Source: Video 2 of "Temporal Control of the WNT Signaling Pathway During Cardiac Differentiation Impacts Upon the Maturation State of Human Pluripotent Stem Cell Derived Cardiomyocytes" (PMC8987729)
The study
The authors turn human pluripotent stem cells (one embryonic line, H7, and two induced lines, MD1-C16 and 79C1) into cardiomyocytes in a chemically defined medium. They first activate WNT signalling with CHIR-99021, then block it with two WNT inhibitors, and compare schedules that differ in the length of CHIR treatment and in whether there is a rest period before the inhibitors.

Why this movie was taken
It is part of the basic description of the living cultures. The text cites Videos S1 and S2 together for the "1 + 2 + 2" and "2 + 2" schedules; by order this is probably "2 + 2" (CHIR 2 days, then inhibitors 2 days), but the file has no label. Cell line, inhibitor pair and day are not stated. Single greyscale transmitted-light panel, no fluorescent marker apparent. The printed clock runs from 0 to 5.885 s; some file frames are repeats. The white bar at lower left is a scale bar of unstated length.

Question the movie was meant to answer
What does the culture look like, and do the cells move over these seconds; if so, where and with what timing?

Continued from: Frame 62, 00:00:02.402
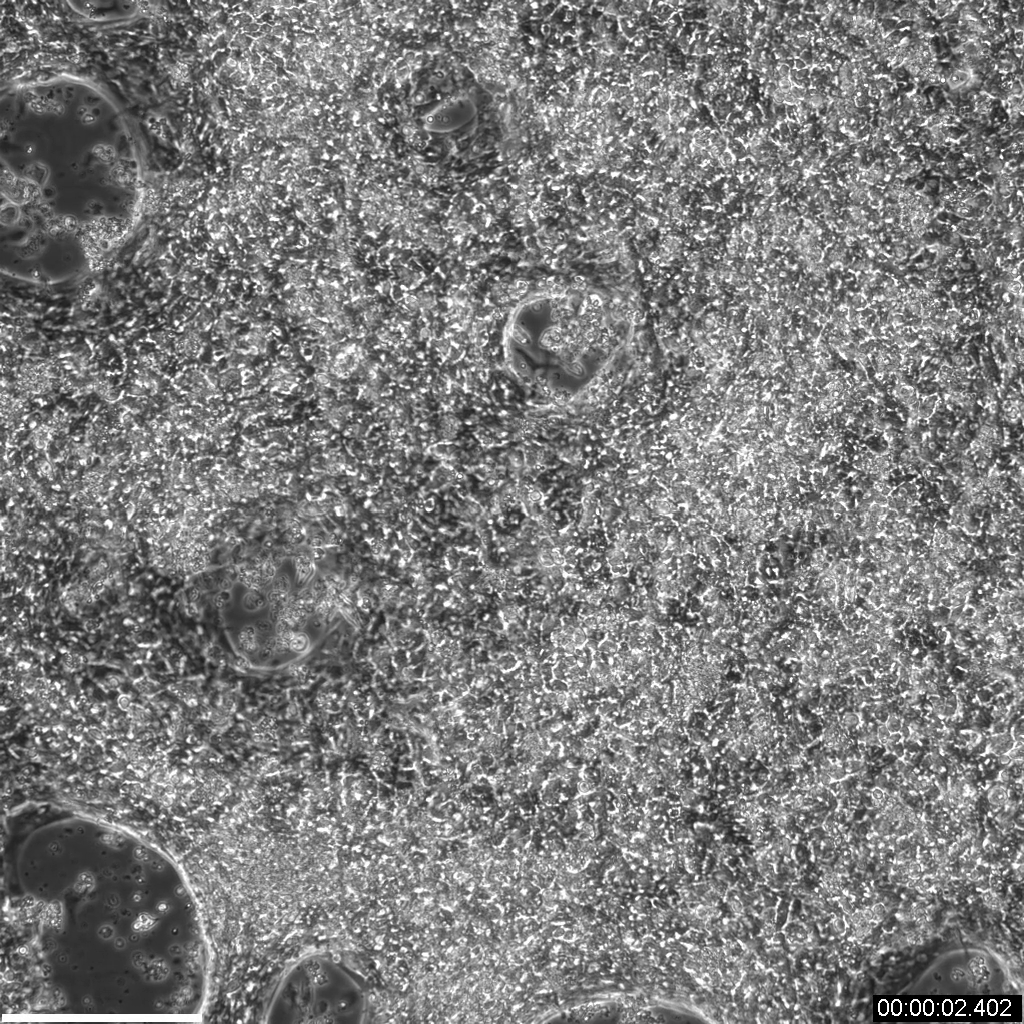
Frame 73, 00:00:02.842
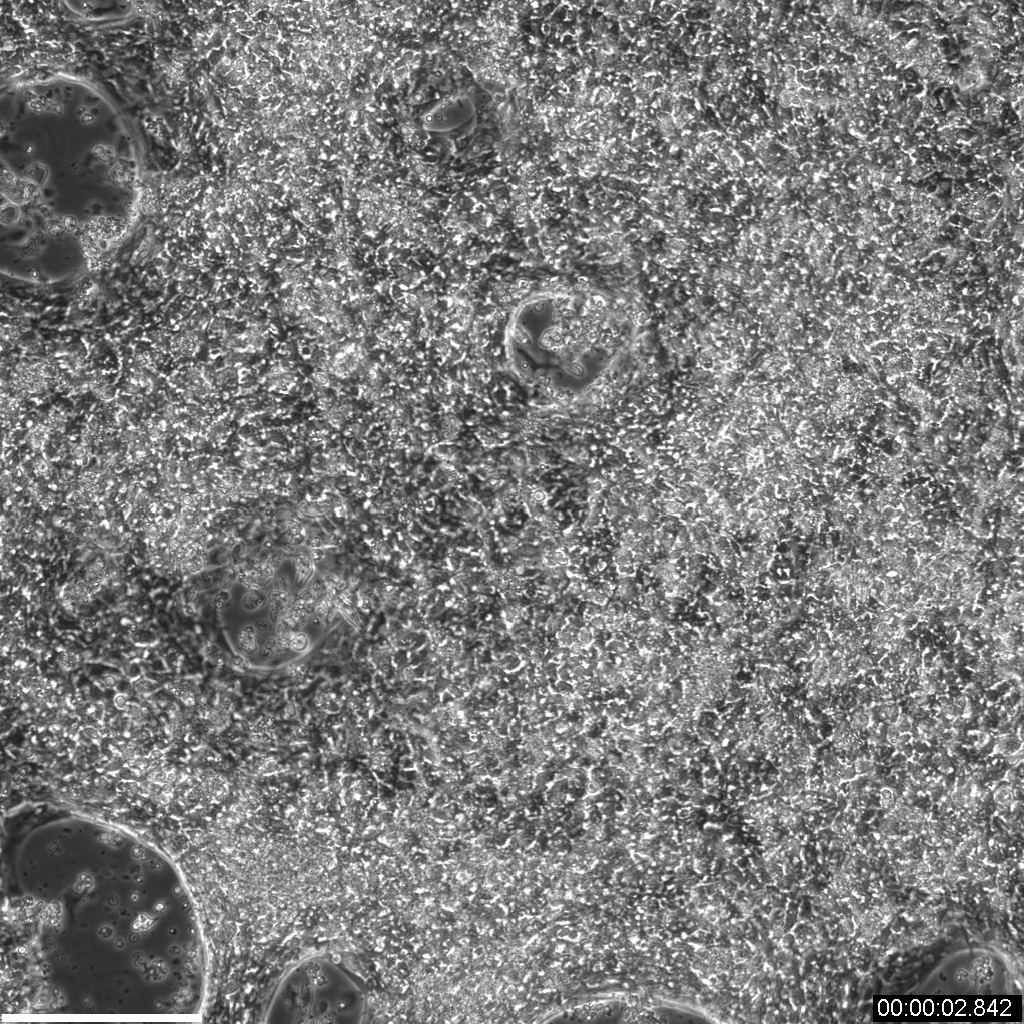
The far side rests and then fires a fourth stroke on time, so the beat looks paced at a steady rate. Far-side cells are still until about 2.5 s, set off at about 2.56 s, reach full displacement near 2.80 s and at the very edge are turning back by 2.84 s. Cells nearer the centre follow in order, and by 2.84 s the near rim of the central gap has covered about half its stroke. Cells beside the large gaps, meanwhile, only finish relaxing from the previous beat between about 2.7 and 2.8 s.

Starts have recurred about every 0.84 s, close to 72 per minute. The rest between them fits the slow diastolic depolarisation of spontaneously firing cardiomyocytes, in which pacemaker current and calcium release bring the membrane back to threshold; neither is measured here.

The central cells' first movement is passive: they are being stretched toward neighbours that have begun to pull, and the front of shortening has so far only entered the far edge. On the earlier pattern it should reach the central gap about 0.1 to 0.2 s later.

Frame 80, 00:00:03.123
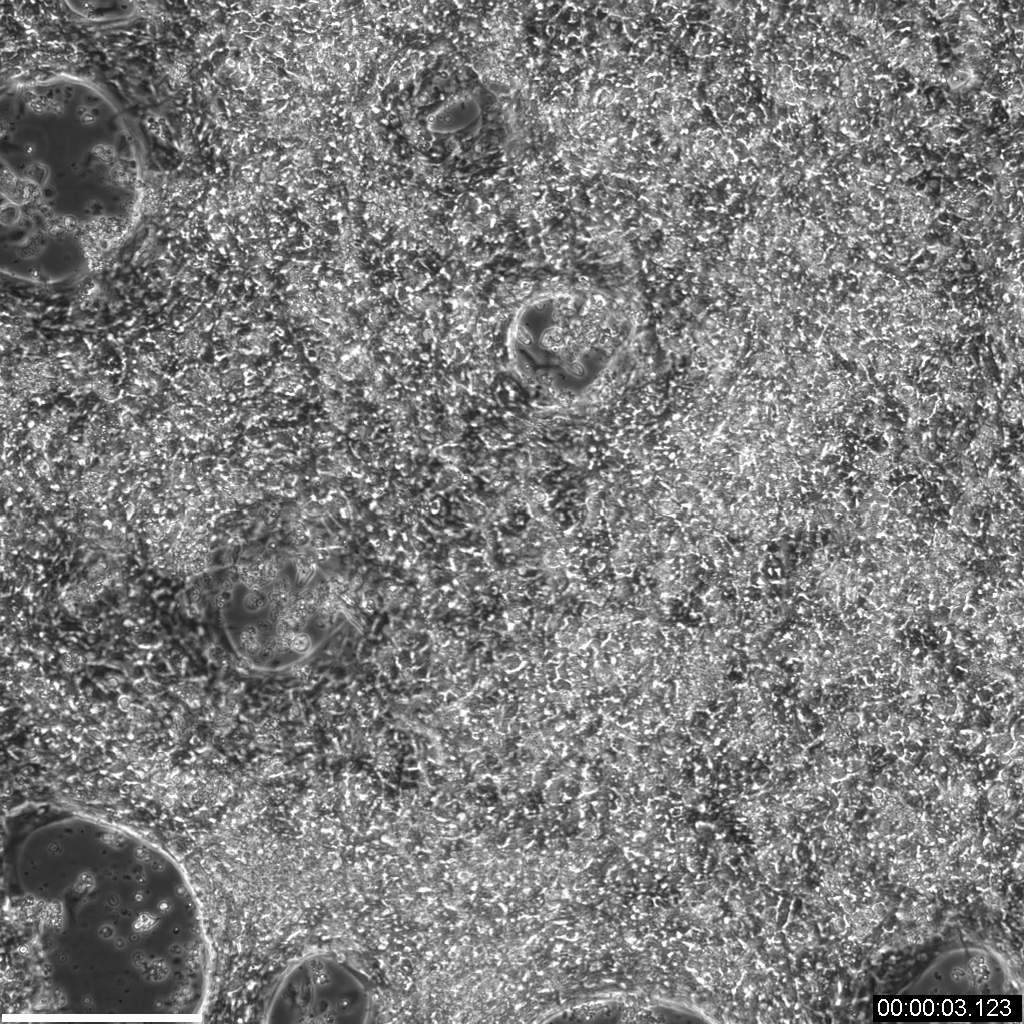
The fourth wave sweeps through the central gap toward the large gaps, keeping the order and lag of the earlier beats. Far-side cells are nearly home by about 3.04 s. Cells at the central gap reach full displacement at about 3.00 s, 0.2 s after the far side, and cells between it and the large gaps at about 3.08 s. At 3.12 s all of these are returning, while only the cells beside the large gaps are still being drawn outward. Debris in the large lower gap stays put.

This weakens passive recoil as the whole explanation: recoil could bring stretched tissue home, but it would hardly shorten it below its resting length, and the tissue behind the front is shortened, by up to about 3% on the far side and 1.5% near the centre. The weaker shortening toward the large gaps suggests fewer or weaker contractile cells there, or firmer attachment.

The centre turned 0.84 s after its third turn, so this cycle is no longer than the others.

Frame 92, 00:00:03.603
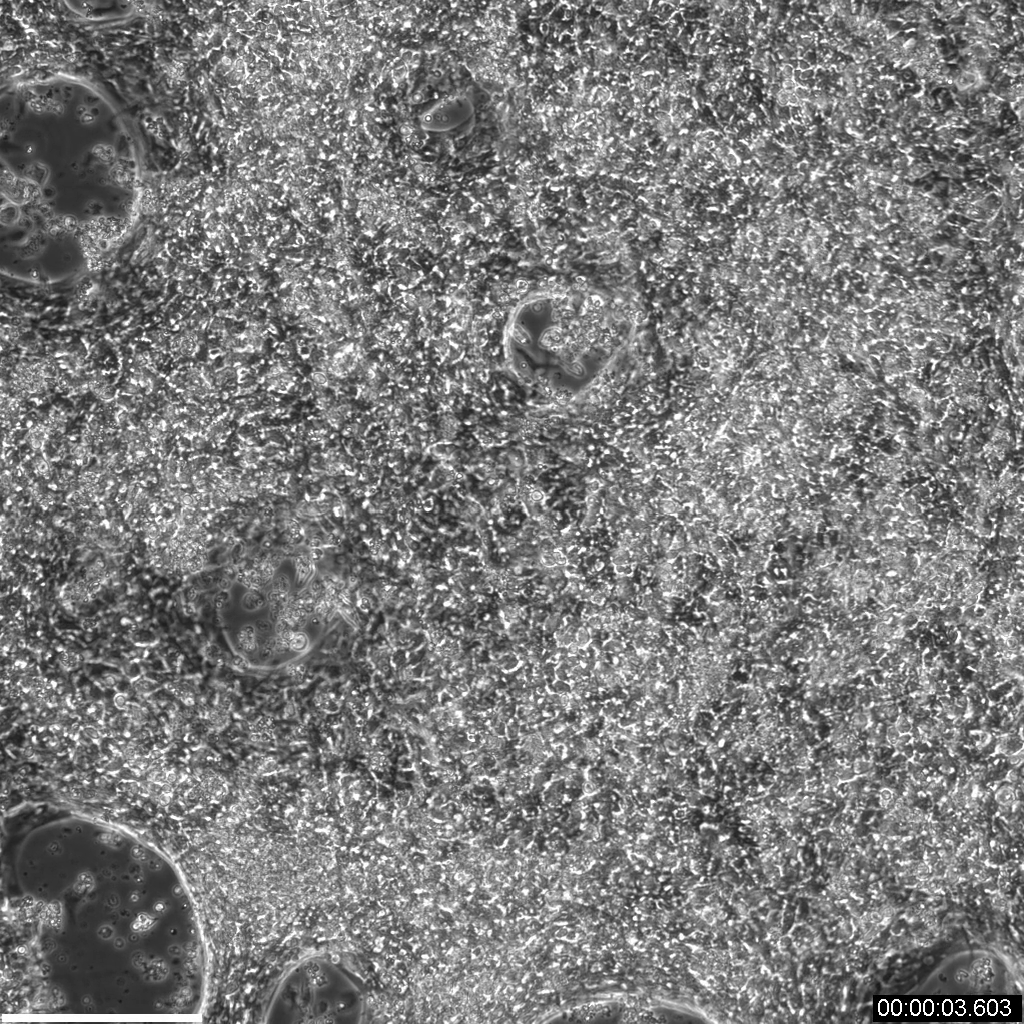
The fourth wave dies out beside the large gaps, and the far side starts a fifth beat. Cells at the central gap are back by about 3.24 s; cells beside the large gaps turn at about 3.2 s and ease back until about 3.5 s. The far side, at rest since about 3.12 s, sets off again at about 3.36 s and is close to full displacement by 3.60 s, when cells at the central gap have covered about a fifth of their stroke. Debris in the large gaps stays put.

This start follows the previous one by about 0.80 s, against 0.84 s before, a difference no larger than one step of the recording, so there is no sign of slowing or speeding. Repeated initiation from the same side, with the visible far edge stretched before it shortens, fits a stable pacemaker region beyond the field. Inner cells join in turn as the wave reaches them. Without voltage or calcium imaging, a graded difference in contraction speed remains possible. On the earlier pattern, the wave should next pass the central gap.

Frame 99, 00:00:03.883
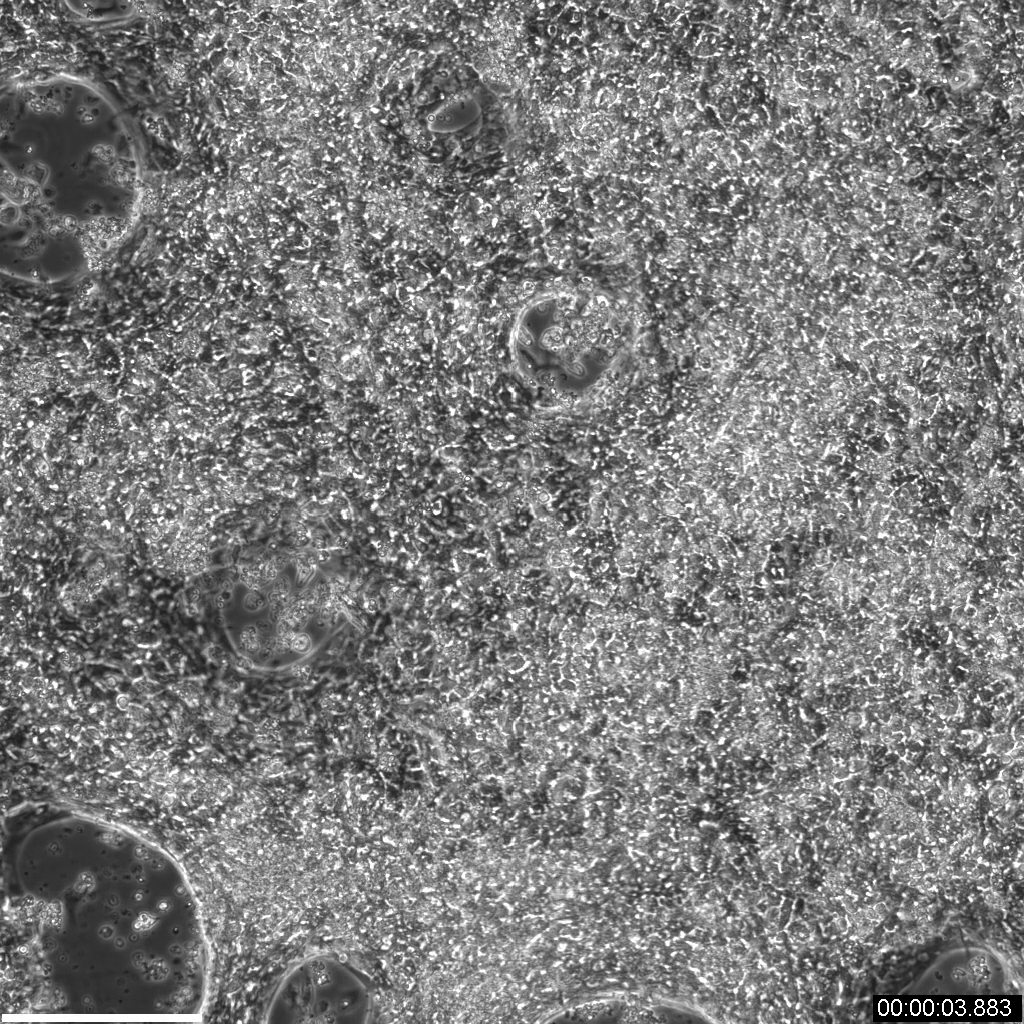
The fifth wave crosses in the same order, so the inner response has followed every far-side stroke one-to-one, with no dropped beat. Far-side cells reach full displacement near 3.64 s and are almost home by 3.88 s. Both rims of the central gap are carried outward together and turn at about 3.76 to 3.84 s; cells between it and the large gaps turn at 3.88 s, and cells beside the large gaps are still moving outward. The cells on the central gap's floor and the debris in the large lower gap barely move.

The far-to-centre lag is again about 0.2 s. One-to-one following fits inner cardiomyocytes that recover excitability before each new impulse arrives. The rims do not need to contract themselves, because they travel with the sheet around them. Movement falls from the far side to roughly three quarters of that at the centre and a third beside the large gaps, as expected if adhesions and stiffer rim tissue take up the pull. Electrical conduction is still inferred from motion alone.

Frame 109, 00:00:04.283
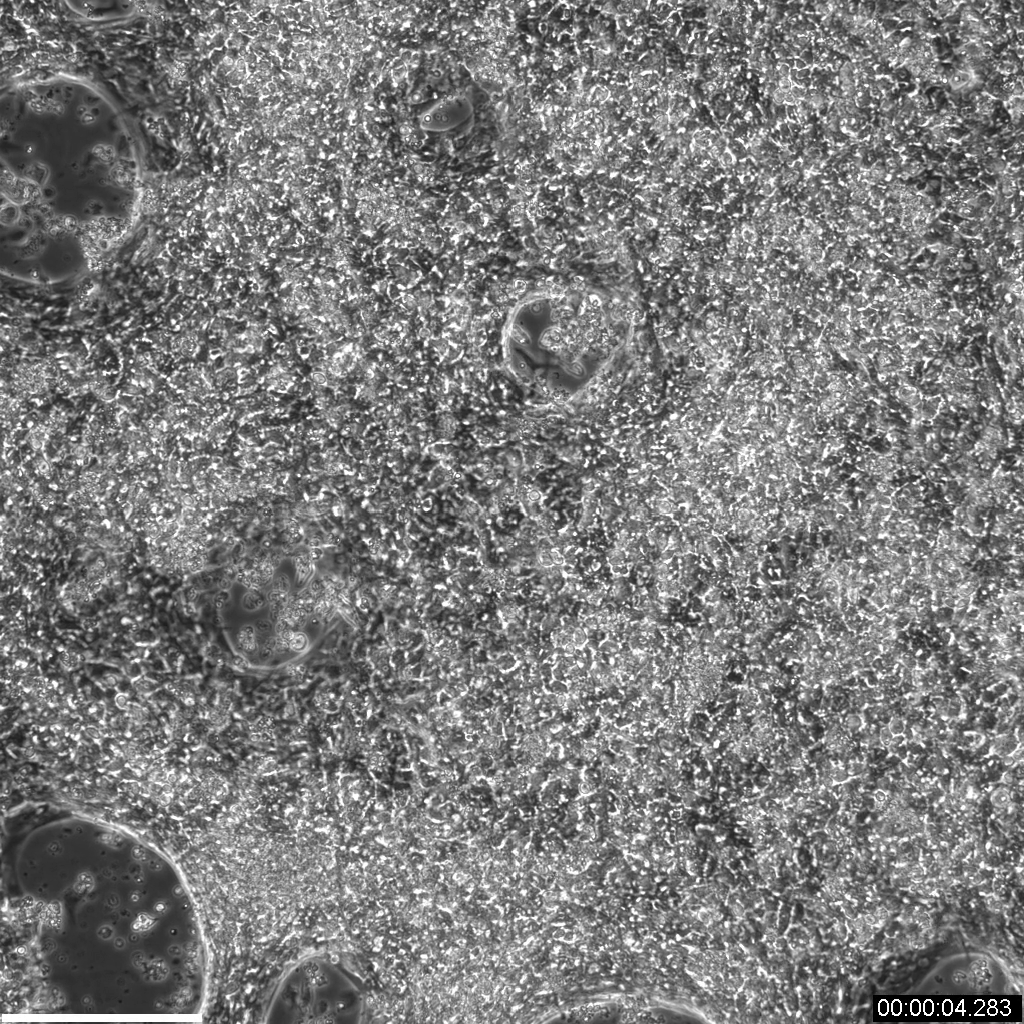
The fifth wave passes out of the centre, and the sixth starts on the far side before the large-gap side has fully relaxed. Both rims of the central gap slide back toward the large gaps, fastest until about 4.00 s, and are home by about 4.1 s; the cells on its floor hardly move, so the sheet again slides over material attached to the dish. Cells beside the large gaps reach their maximum at about 4.00 s and are still easing back at 4.28 s.

Each region returns to about the same resting position, which suggests that calcium clearance keeps pace with this rate, though calcium is not imaged. It also argues against contracture or detachment.

The far side, at rest from about 3.95 to 4.15 s, sets off again at about 4.20 s and by 4.28 s has covered about a quarter of its stroke. Diastole on one side thus overlaps late relaxation on the other, as it must when a wave takes about half a cycle to cross the sheet.

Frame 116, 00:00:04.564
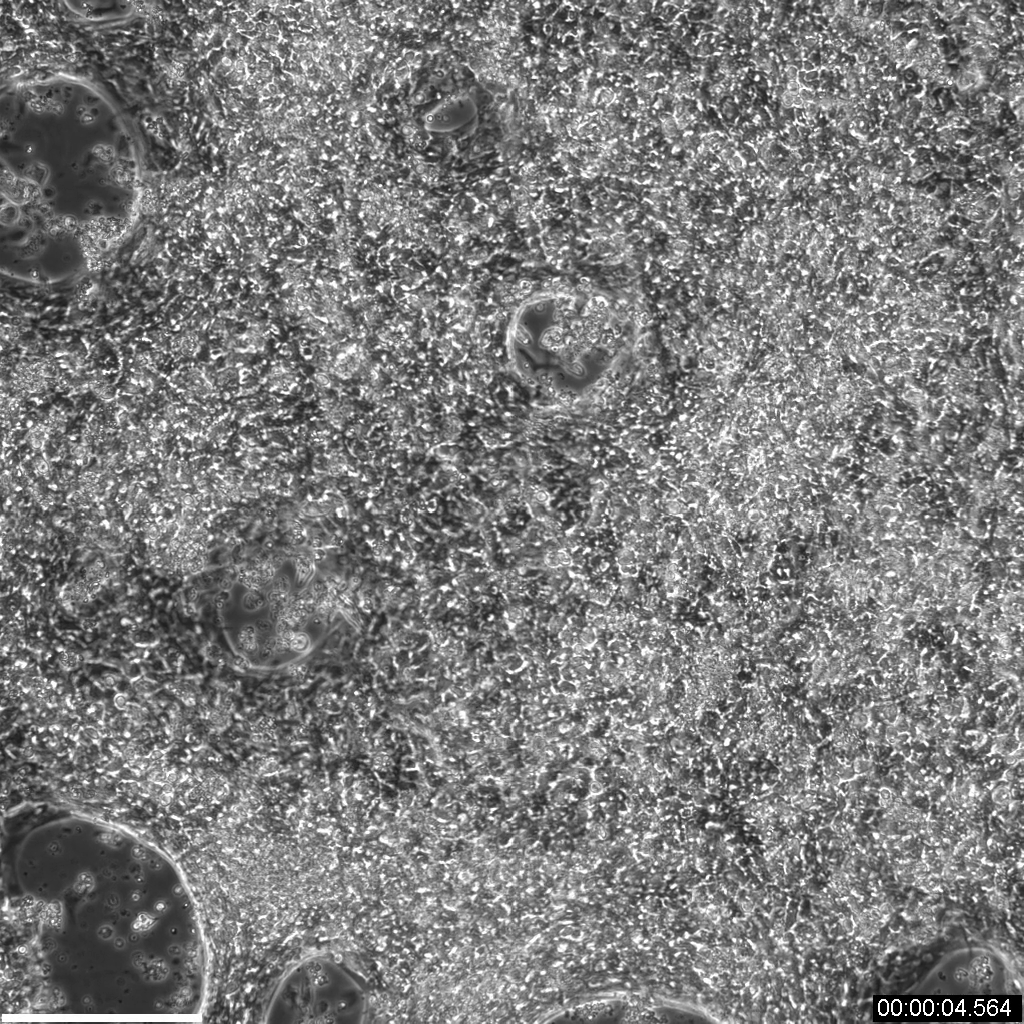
The sixth wave is entering the sheet from the same side and on time, so its pacing looks close to regular rather than merely repeated. Far-side cells reach full displacement at about 4.48 s and are turning back by 4.56 s. The front of shortening lies between the far edge and the central gap at 4.56 s; cells at that gap have covered about two thirds of their outward stroke and are still moving, stretched toward the approaching front. Cells beside the large gaps have barely started. Debris in the large gaps stays put.

The six far-side peaks span about 4.16 s, averaging 0.83 s per cycle, or 72 per minute, and no single cycle differs from this by more than one step of the recording. Stem-cell cardiomyocytes are known to have almost no inward-rectifier potassium current (PMC4315032), so their resting membrane is easily brought to threshold; that could sustain this rhythm without an external stimulus, although voltage is not measured.

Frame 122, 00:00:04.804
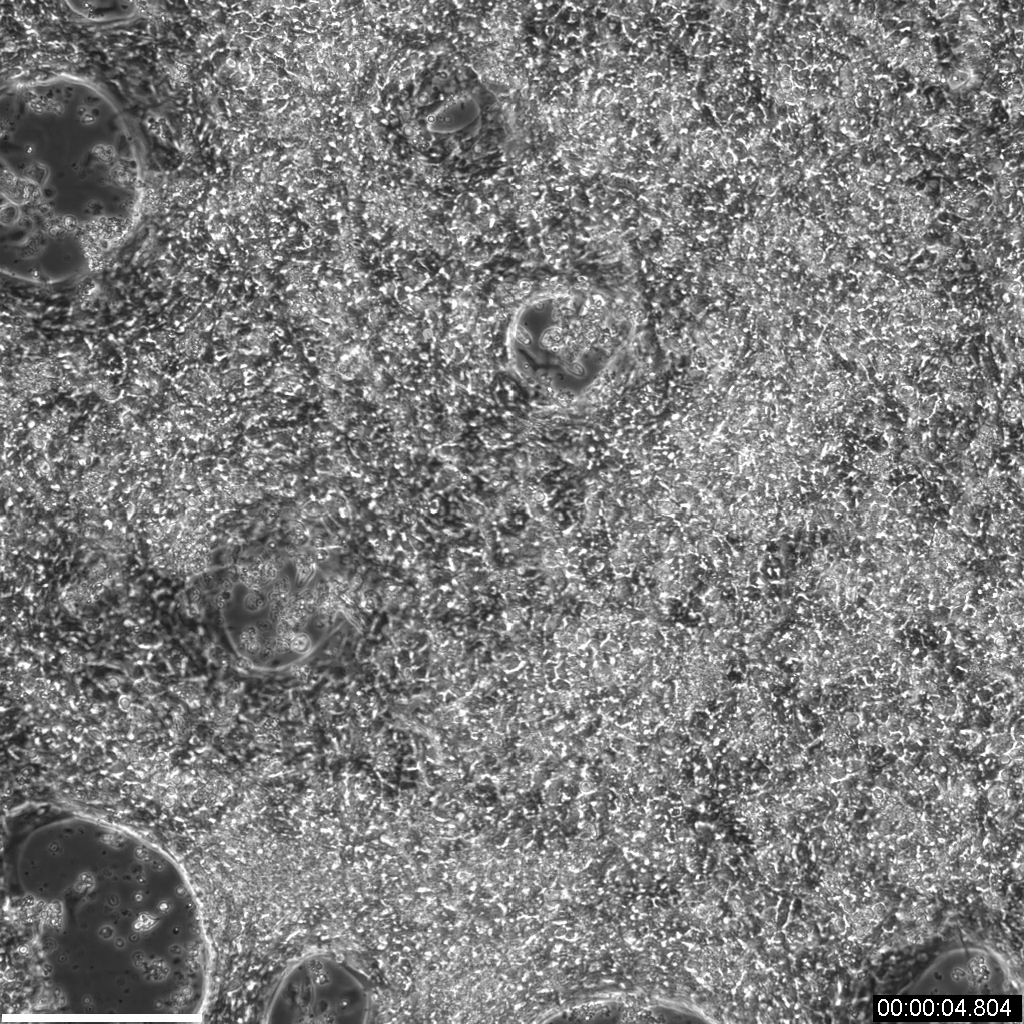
The sixth wave passes through the central gap, so the inner response still follows each far-side stroke one-to-one. The far rim of that gap turns at about 4.6 s and the near rim at about 4.68 s; cells between it and the large gaps turn at about 4.72 s. Far-side cells are almost home by then. By 4.80 s the centre is well on its way back, and only cells beside the large gaps are still being drawn outward. Debris in the large lower gap stays put.

Relaxation thus travels in the same order as contraction: outer cells first, then the centre, then the large-gap side. A calcium transient that starts later further in would also end later, which fits a travelling wave. Slower elastic recoil of the inner tissue alone would delay the return but not the peak, and here the peak itself is delayed by about 0.2 s at the centre.

